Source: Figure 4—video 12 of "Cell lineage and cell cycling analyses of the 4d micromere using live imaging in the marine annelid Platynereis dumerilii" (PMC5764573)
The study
The authors film live embryos of a marine worm and manually trace, cell by cell, the descendants of one early embryonic cell, the 4d micromere, whose first division gives a left (ML) and a right (MR) mesoblast.

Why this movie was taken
It is one of a series from a single wild-type embryo (Sample A), each highlighting a different sub-lineage of ML; here 8ml, a daughter from the eighth division in the ML series. The D quadrant was injected at the four-cell stage with mRNA for HistoneH2A-mCherry (nuclei), mVenus-Cdt1(aa1-147) (nuclear cell cycle reporter) and EGFP-caax (membranes); fluorescence is shown in grey, and uninjected regions are dark. Spots were placed by hand on nuclei in Imaris: blue/cyan, ML lineage; yellow, 8ml sub-lineage; orange, MR lineage (only partly traced); pink/magenta, putative primordial germ cells. Single panel, 3D confocal projection, posterior view; a 360-degree rotation may be included. One stack every 10 min for about 12 h from 8 h post-fertilization, warmer than 18°C; clock shows elapsed time. Scale bar 20 µm.

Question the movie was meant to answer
Where do the highlighted cells lie over time, how do they divide, and how are they arranged relative to the other traced cells?

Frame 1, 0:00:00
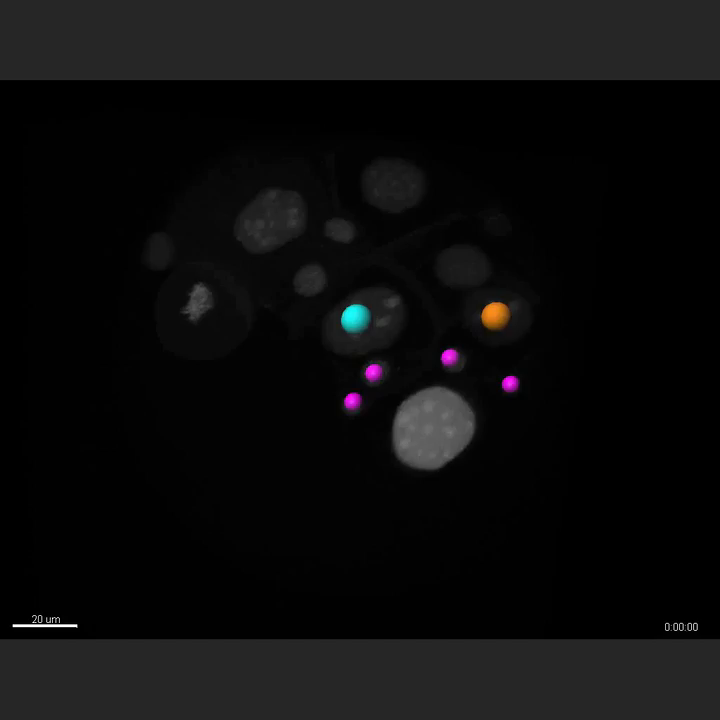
This is a spiralian embryo whose left and right trunk mesoderm trace to the two mesoblasts, ML and MR, born from 4d. From other work, each mesoblast first buds off small cells regarded as putative primordial germ cells, then divides repeatedly like a stem cell, keeping a large self-renewing parent and leaving a series of smaller daughters that build a mesodermal band. The movie asks when 8ml arises in that series, how it divides, and where its progeny sit.

The system is at the start of that program. One ML and one MR nucleus are marked, side by side, with no 8ml cell yet. Four putative germ cells already lie beneath them, two nearer each mesoblast, fitting two unequal divisions per side. Their tiny nuclei beside ML's broad one show how unequal those divisions were. ML looks to be in interphase, with an intact, rounded nucleus holding a few brighter bodies. An unmarked D-quadrant neighbour is in mitosis, its cell rounded and its chromosomes condensed into a ragged mass, so divisions here are not synchronous. The very large, bright nucleus below the germ cells probably belongs to the yolky macromere 4D. HistoneH2A and Cdt1 share one grey scale, so brightness alone cannot give cell cycle phase.

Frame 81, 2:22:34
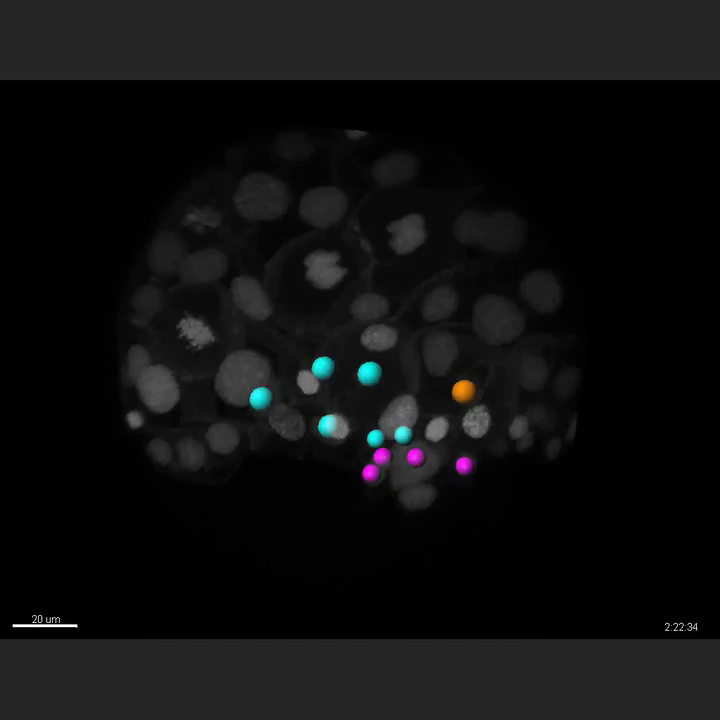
ML is now working as a stem-cell-like mesoblast, adding five marked descendants in about 2 h 20 min, or one roughly every half hour (first seen near 0:12, 0:41, 1:10, 1:50 and 2:22). Two small cells appear first, by 0:41, settling among the putative germ cells. Three more follow beneath and lateral to ML. They are 3ml to 7ml, since the authors' traces of this embryo mark the first as 3ml and the newest as 7ml, so 8ml, still unmarked, is next. The lateral cells may begin the left mesodermal band. The newest pair, side by side with similar spots, suggests a less unequal division, though spots are hand-placed and only hint at nuclear size.

The four putative germ cells stay four and tiny. That fits pulse labelling elsewhere, in which they make DNA only at about 6 to 8 h post-fertilization and then stop (PMC3348064). MR's missing daughters reflect partial tracing.

The macromere 4D, so labelled by the authors in this embryo, condenses its chromosomes near 2:00 and is replaced by two dimmer nuclei, so it has divided. Unmarked D-quadrant neighbours also multiply, several now in mitosis.

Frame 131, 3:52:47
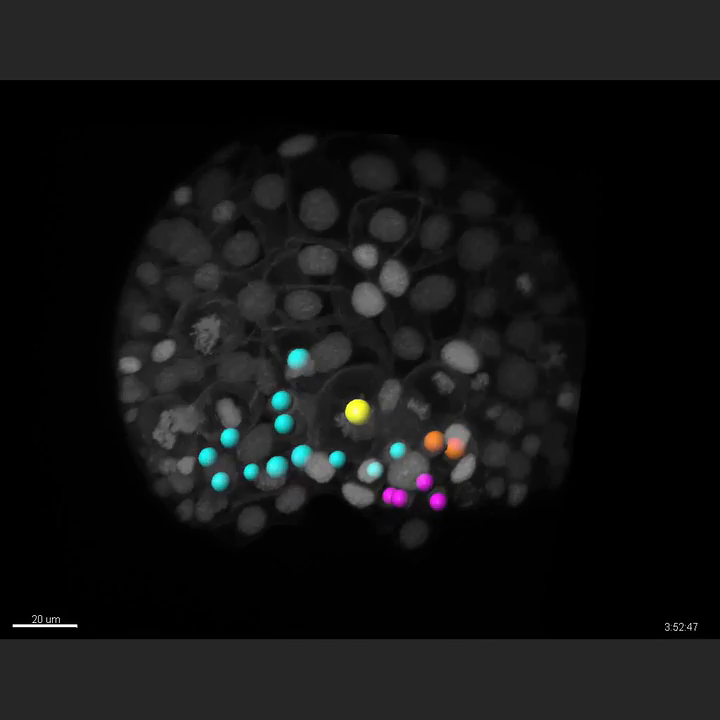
8ml is now born, and the left mesoblast lineage has shifted from simple budding to division of its daughters as well, going from 6 to 13 marked nuclei in 90 minutes. Before ML divides, a lateral descendant seems to yield two cells by 2:51. The one beneath ML condenses its chromosomes then and is a larger and a smaller spot by 3:02. 7ml, ML's previous daughter, also divides at 3:13 and has three descendants by 3:52. The left descendants now form an arc running laterally from 8ml, probably the early mesodermal band.

At 3:13 ML itself divides unequally, and here the size order reverses: 8ml keeps the large nucleus in ML's former place. The other product, 8ML in the authors' trace of this embryo, is a small cell just beneath it beside the germ cells. So 8ml does not fit the small-bud pattern; the stem series continues in name through the small cell. By 3:52 8ml's cell has rounded up with ragged, condensed chromatin, so it is already entering mitosis, about 40 minutes later.

MR's marked lineage now has two nuclei. A large unmarked cell opposite 8ml is in anaphase, perhaps its right counterpart. The four putative germ cells remain undivided but have drawn closer together.

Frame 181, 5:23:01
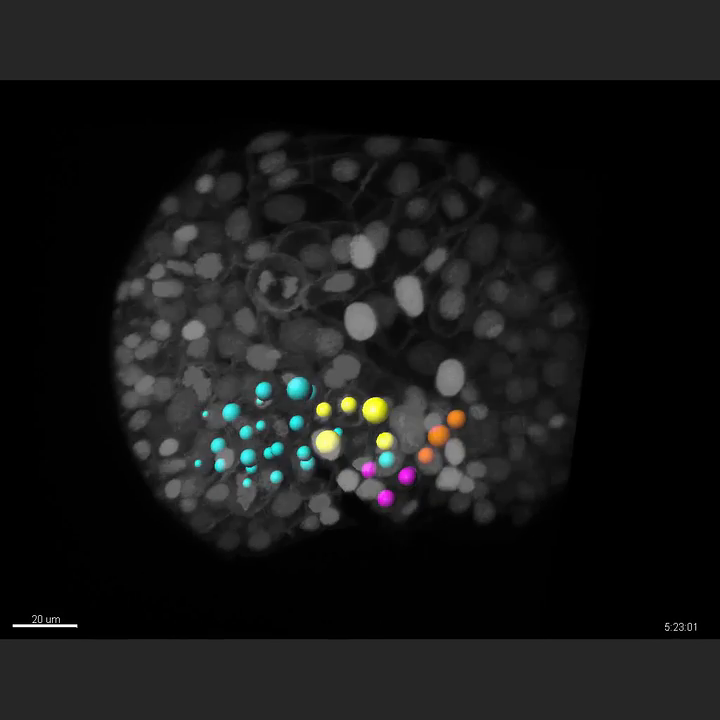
8ml now behaves like a self-renewing mesoblast, going from one nucleus to five in 90 minutes and lying between the left band and the marked MR descendants. The division caught starting at 3:52 is finished by 4:07 and is unequal, leaving a large medial cell and a small daughter on the band side. The large cell rounds up with condensed chromatin at 4:39, and by 4:54 a second large nucleus lies below and lateral to it, suggesting a more equal split. By 5:23 two more small nuclei appear; which parents made them is unclear. Divisions about 45 minutes apart leave little time for growth.

The whole ML lineage roughly doubles, from 13 to about 27 marked nuclei, turning the lateral arc into a compact, several-rows-deep field, probably the left mesodermal band. Its many tiny spots fit unequal divisions.

Marked MR nuclei rise to three. All four putative germ cells are present until 5:08 and three are visible at 5:23, so one is probably hidden; none has visibly divided.

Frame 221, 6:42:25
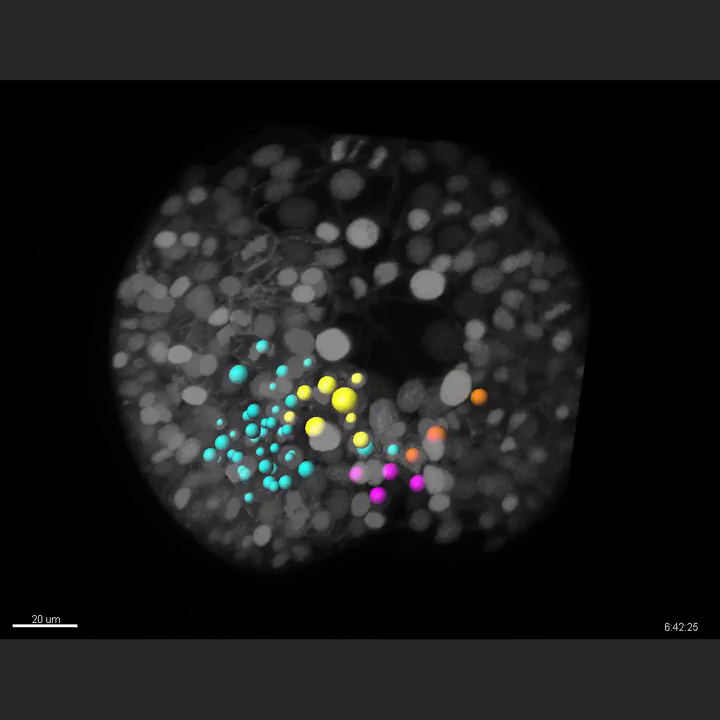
The 8ml lineage goes on making small cells from larger parents, but more slowly, rising from five nuclei to eight in 80 minutes. The lower large cell buds a small daughter on its band side by 5:44. The large medial cell, still the biggest, does much the same between 6:06 and 6:20. One more small nucleus appears by 6:42, its parent unclear. The medial cell's last evident large division was before 4:54, so the 45-minute rhythm I described is not constant; cycles are probably lengthening. The clone stays together as an arc between the band and the midline.

8ml's small sister 8ML, beside the germ cells, behaves quite differently. It stays single for about three and a half hours after its birth at 3:13 and only at 6:42 becomes two, a larger and a smaller nucleus. The two products of one division therefore run at very different paces.

The ML lineage grows from about 28 to a little over 40 marked nuclei, and the band narrows while reaching farther from the germ cells. Its largest upper cell shifts laterally and gains a smaller neighbour by 6:42, probably a daughter.

The fourth germ cell is visible again, supporting concealment at 5:23, and none divides. MR stays at three marked nuclei, though one moves laterally.

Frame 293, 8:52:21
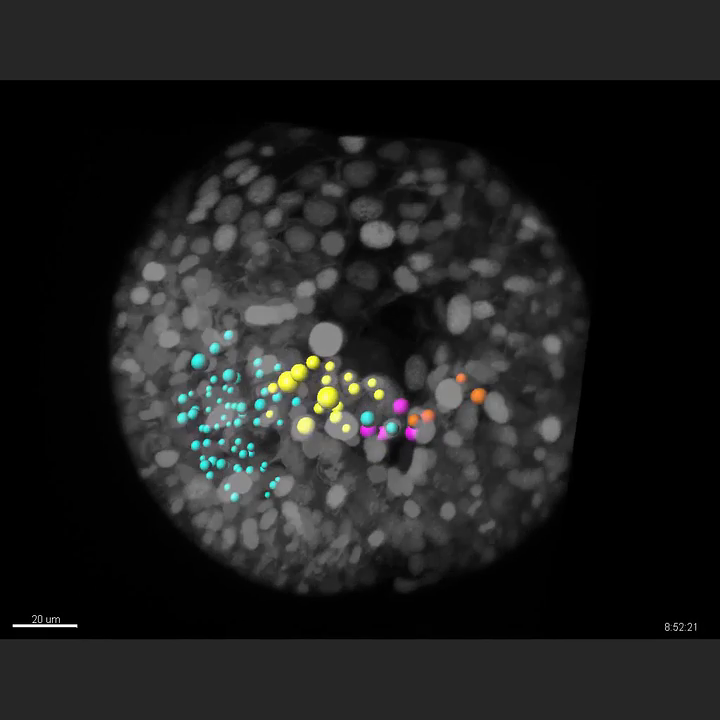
The 8ml clone keeps producing small cells while retaining large parents, roughly doubling from 8 to about 17 nuclei in 130 minutes, so its pace resembles the previous interval's. Division comes in bursts: about 11 nuclei are already visible at 6:53, then the count rises slowly to about 13 by 8:02. By 7:47 three large nuclei are evident where there were two, suggesting a more equal division or regrowth of a daughter. Small progeny now lie on the midline side as well as beside the band, and the clone reaches toward the germ cells, probably placing new mesoderm at the posterior end.

The rest of the ML lineage climbs to roughly 60 nuclei, mostly small, spread more loosely laterally. The two ML cells beside the germ cells are 8ML's daughters, and they stay two, so that branch is cycling slowly while its sister clone doubles. The four germ cells remain undivided. They gather closer and move up toward 8ml's progeny as the embryo's lower notch fills with labelled cells, probably through ectoderm spreading. Marked MR nuclei reach five by 8:09; four are visible now, one probably hidden.

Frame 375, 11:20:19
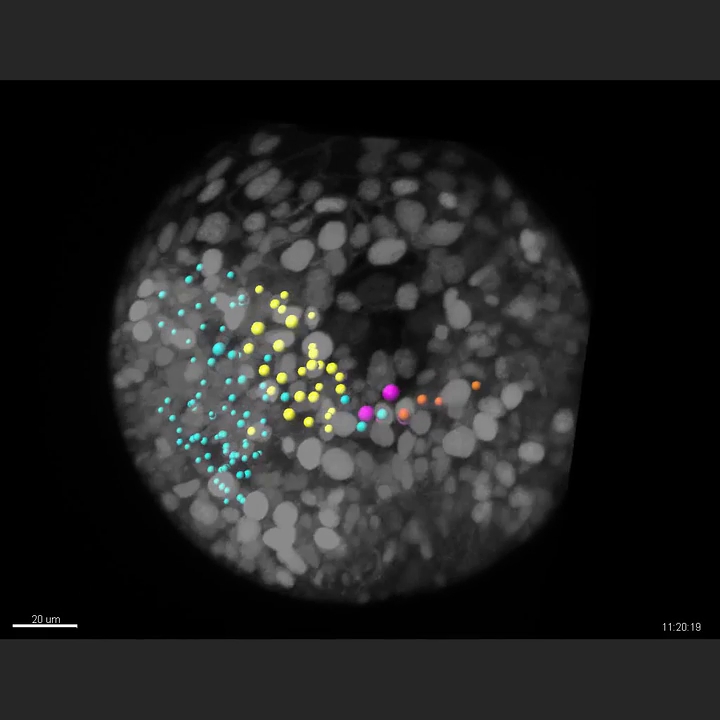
The 8ml clone is leaving its few-large-parents phase and becoming a population of more equal cells, going from about 17 to 29 marked nuclei in roughly 150 minutes. The largest nuclei lose their dominance gradually: the biggest spot is about twice the clone's median diameter at 8:52, still close to twice at 10:00, and only about 1.3 times by 10:22. This suggests that the parents divide more equally or shrink through repeated cleavage with little growth, although spot size is only a rough guide.

From about 10:10 the compact clone stretches into a column along the edge of the left band, from about 26 to 43 µm end to end by 11:20, reaching away from the germ cells while its other end stays near them. Cell rearrangement probably adds to division here.

The rest of the ML lineage climbs to roughly 80 small nuclei and extends the same way, so the whole band is probably lengthening. The pair of 8ML daughters beside the germ cells becomes three by 9:32, so this branch does divide, but nearly three hours after its previous division. No germ cell visibly divides, though the four now overlap and not all are visible.

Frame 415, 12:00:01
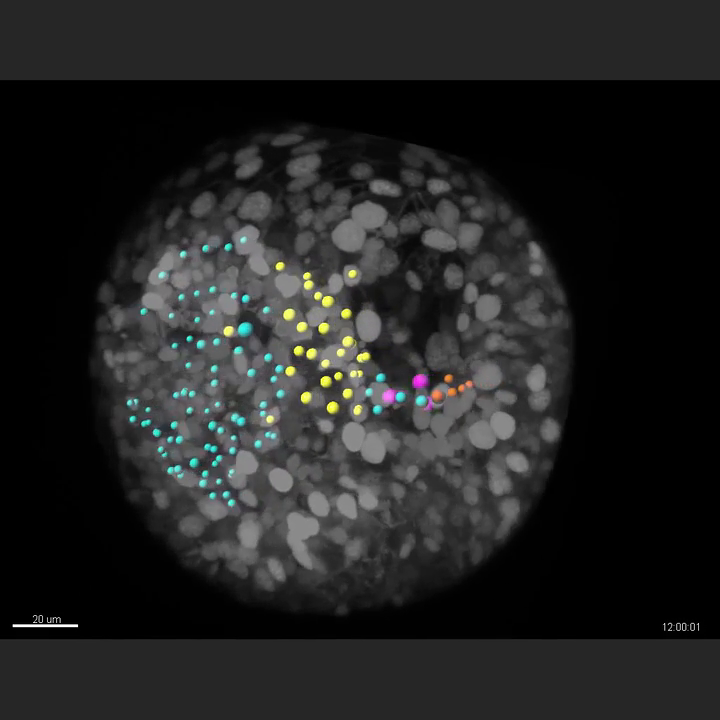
The 8ml clone is now mostly holding its place and number, a cohesive part of the left mesoderm, while its sister branch 8ML becomes active. 8ml stays near 29 marked nuclei over these 40 minutes, and no burst of division stands out. Its cycles are probably lengthening, though the interval is too short to prove it. The 8ML nuclei beside the germ cells go from three to four by 11:34 and five by 11:45, forming a small cluster between the column and the germ cells.

The clone is not rigid. One 8ml nucleus shifts outward past the largest ML nucleus, lying on its midline side at 11:20, over it near 11:42 and lateral to it by 11:52, so neighbours exchange places at the clone's edge. A second 8ml nucleus still lies among ML cells at the band's inner edge.

The clone runs as a column between the lateral ML band and the unlabelled central region, with one end near the germ cells. Its shift at the final 12:00:01 time point is view rotation, not migration.

All four germ cells are distinguishable again by 11:31, with no sign of division. They sit at the midline between the left clone and five or six marked MR nuclei, few because of partial tracing.

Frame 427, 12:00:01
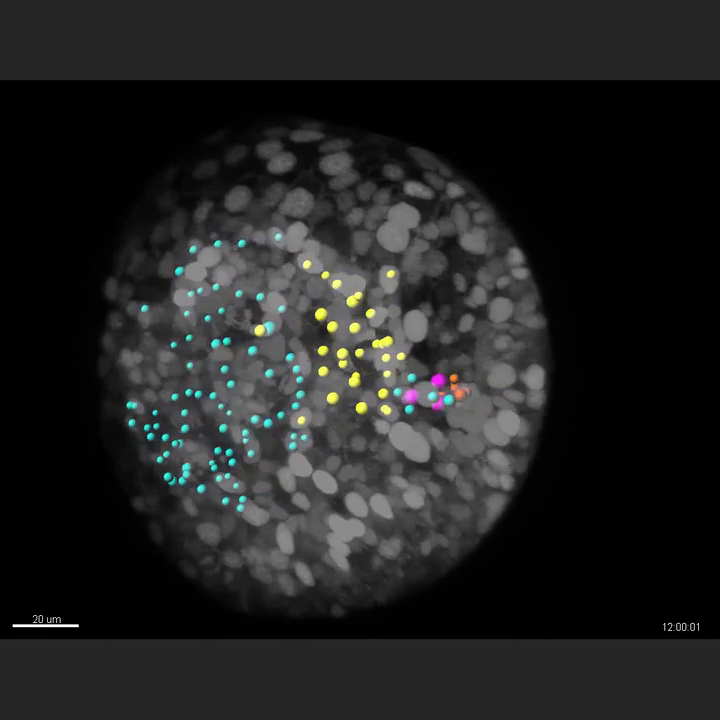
No developmental time passes here. The clock stays at 12:00:01 while the view turns, so nothing divides or migrates, but the turn shows how the lineages lie in depth. The 8ml clone sits beneath the outer layer, because the large unmarked nuclei beside it, probably surface ectoderm, sweep past faster than its own nuclei do. That fits mesoderm forming an inner layer under the ectoderm.

The germ cells shift less than the 8ml nuclei, so they lie farther from the left surface, toward the midline. The ML nuclei beside them, 8ML's progeny, shift much more than the germ cells and about as much as the lower 8ml column, so they lie nearer the posterior surface than the germ cells they adjoin. The marked MR nuclei bunch up as the view turns, which suggests that they form a row running inward.

The 8ml nucleus beside the largest ML nucleus now partly overlaps it, lying slightly nearer the surface, so the two are still close neighbours. A second 8ml nucleus lies at the inner edge of the lateral ML band, so the clone is mostly, not entirely, cohesive.

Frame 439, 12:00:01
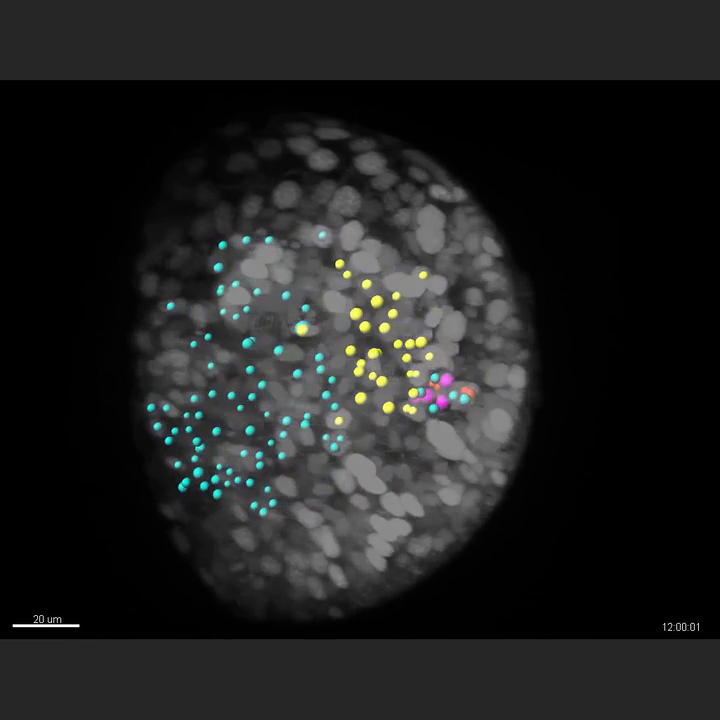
The embryo stays at 12:00:01 while the view turns further, so no cell divides or moves, but the turn sharpens the depth order of the lineages. The 8ML progeny beside the germ cells shift far more than the germ cells and slightly less than most of the 8ml column. They therefore probably link the column to the germ cells rather than sharing the germ cells' depth.

One marked MR nucleus appears to pass to the other side of the germ cells while others shift the opposite way. This supports a row of MR cells running inward, deep to the germ cells.

The 8ml column moves about as much as the adjoining edge of the ML band, so the two probably form one continuous mesodermal layer beneath the ectoderm. Both 8ml outliers shift more than the column and probably lie nearer the surface. The upper one now overlaps the largest ML nucleus almost completely, so the two are stacked in depth.

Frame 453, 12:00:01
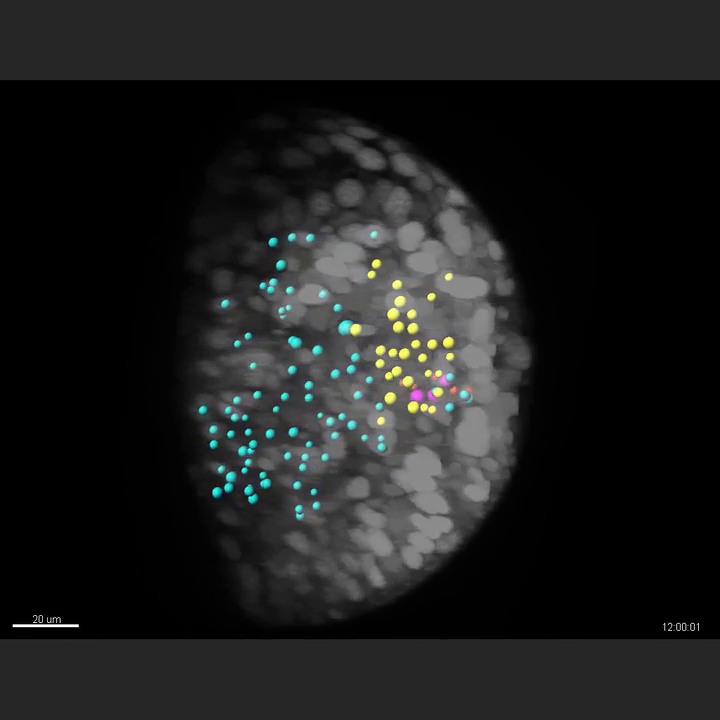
The embryo is still at 12:00:01, so no cell divides or migrates; the turning view brings the left side round and shows the mesoderm as a curved layer. Lateral ML nuclei sweep past fastest, the band's inner edge somewhat less and most of the 8ml column least, a gradient that probably reflects one sheet wrapping around the flank. The large unmarked nuclei on the posterior side now appear as a row along the embryo's edge, outside the 8ml column, supporting an ectodermal cover over mesoderm.

The lower end of the 8ml column now overlaps the germ cells, which barely shift, so they lie deeper. Three are distinguishable and one is probably hidden. Some MR nuclei pass behind them, again placing MR cells deeper in this view.

The upper 8ml outlier has separated from the largest ML nucleus by moving past it, confirming that it lies nearer the surface. The lower one moves almost in step with adjacent ML nuclei, so it probably belongs to the band's edge.

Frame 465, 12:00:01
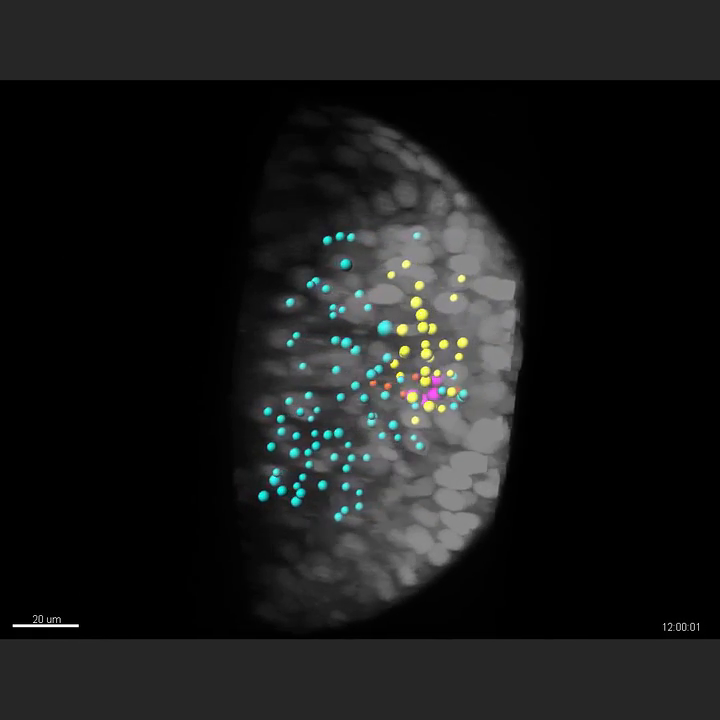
The embryo is still at 12:00:01, so no cell divides or moves, but the view is nearing the left flank and shows the mesoderm's front-to-back layout. The left ML mesoderm spreads forward from the posterior end, with the 8ml clone at its posterior side and older ML progeny farther forward. Unmarked nuclei, probably ectoderm, lie behind 8ml; the straight edge that cuts them off looks like the stack boundary, not the embryo's outline.

The germ cells barely shift, and slightly the opposite way to the left mesoderm, placing them deep to it, near the midline. Most marked MR nuclei pass behind them and appear on their forward side, with at least one still posterior. The inward row I described therefore probably runs forward on the right side, the partly traced counterpart of the left mesoderm.

The upper 8ml outlier overtakes its large ML neighbour further and now overlaps the column's margin only in projection.

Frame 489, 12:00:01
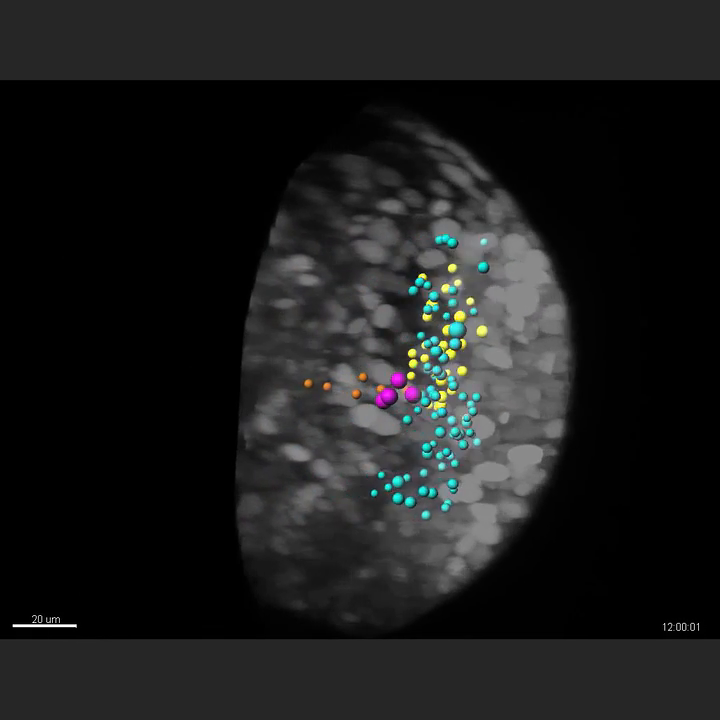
The embryo is still at 12:00:01, so no cell divides or moves, but the turn passes the left flank and shows its lineages from the anterior, inner side. The left mesoderm is probably a thin sheet, because ML nuclei that looked widely spread now collapse into a narrow strip, nearly edge-on. Large unmarked nuclei, probably ectoderm, still line its outer side. The older ML progeny now pass in front of 8ml, confirming that 8ml lies more posterior; their mixing here is overlap in projection, not interleaving of the two groups.

All four germ cells become clearly visible beside the strip's inner face, supporting a deep position near the midline. MR nuclei extend away from them on the side opposite the ML cells, so the row I described as running forward also runs outward into the right side. The lower end of the ML sheet bends inward, so the sheet is curved rather than flat.

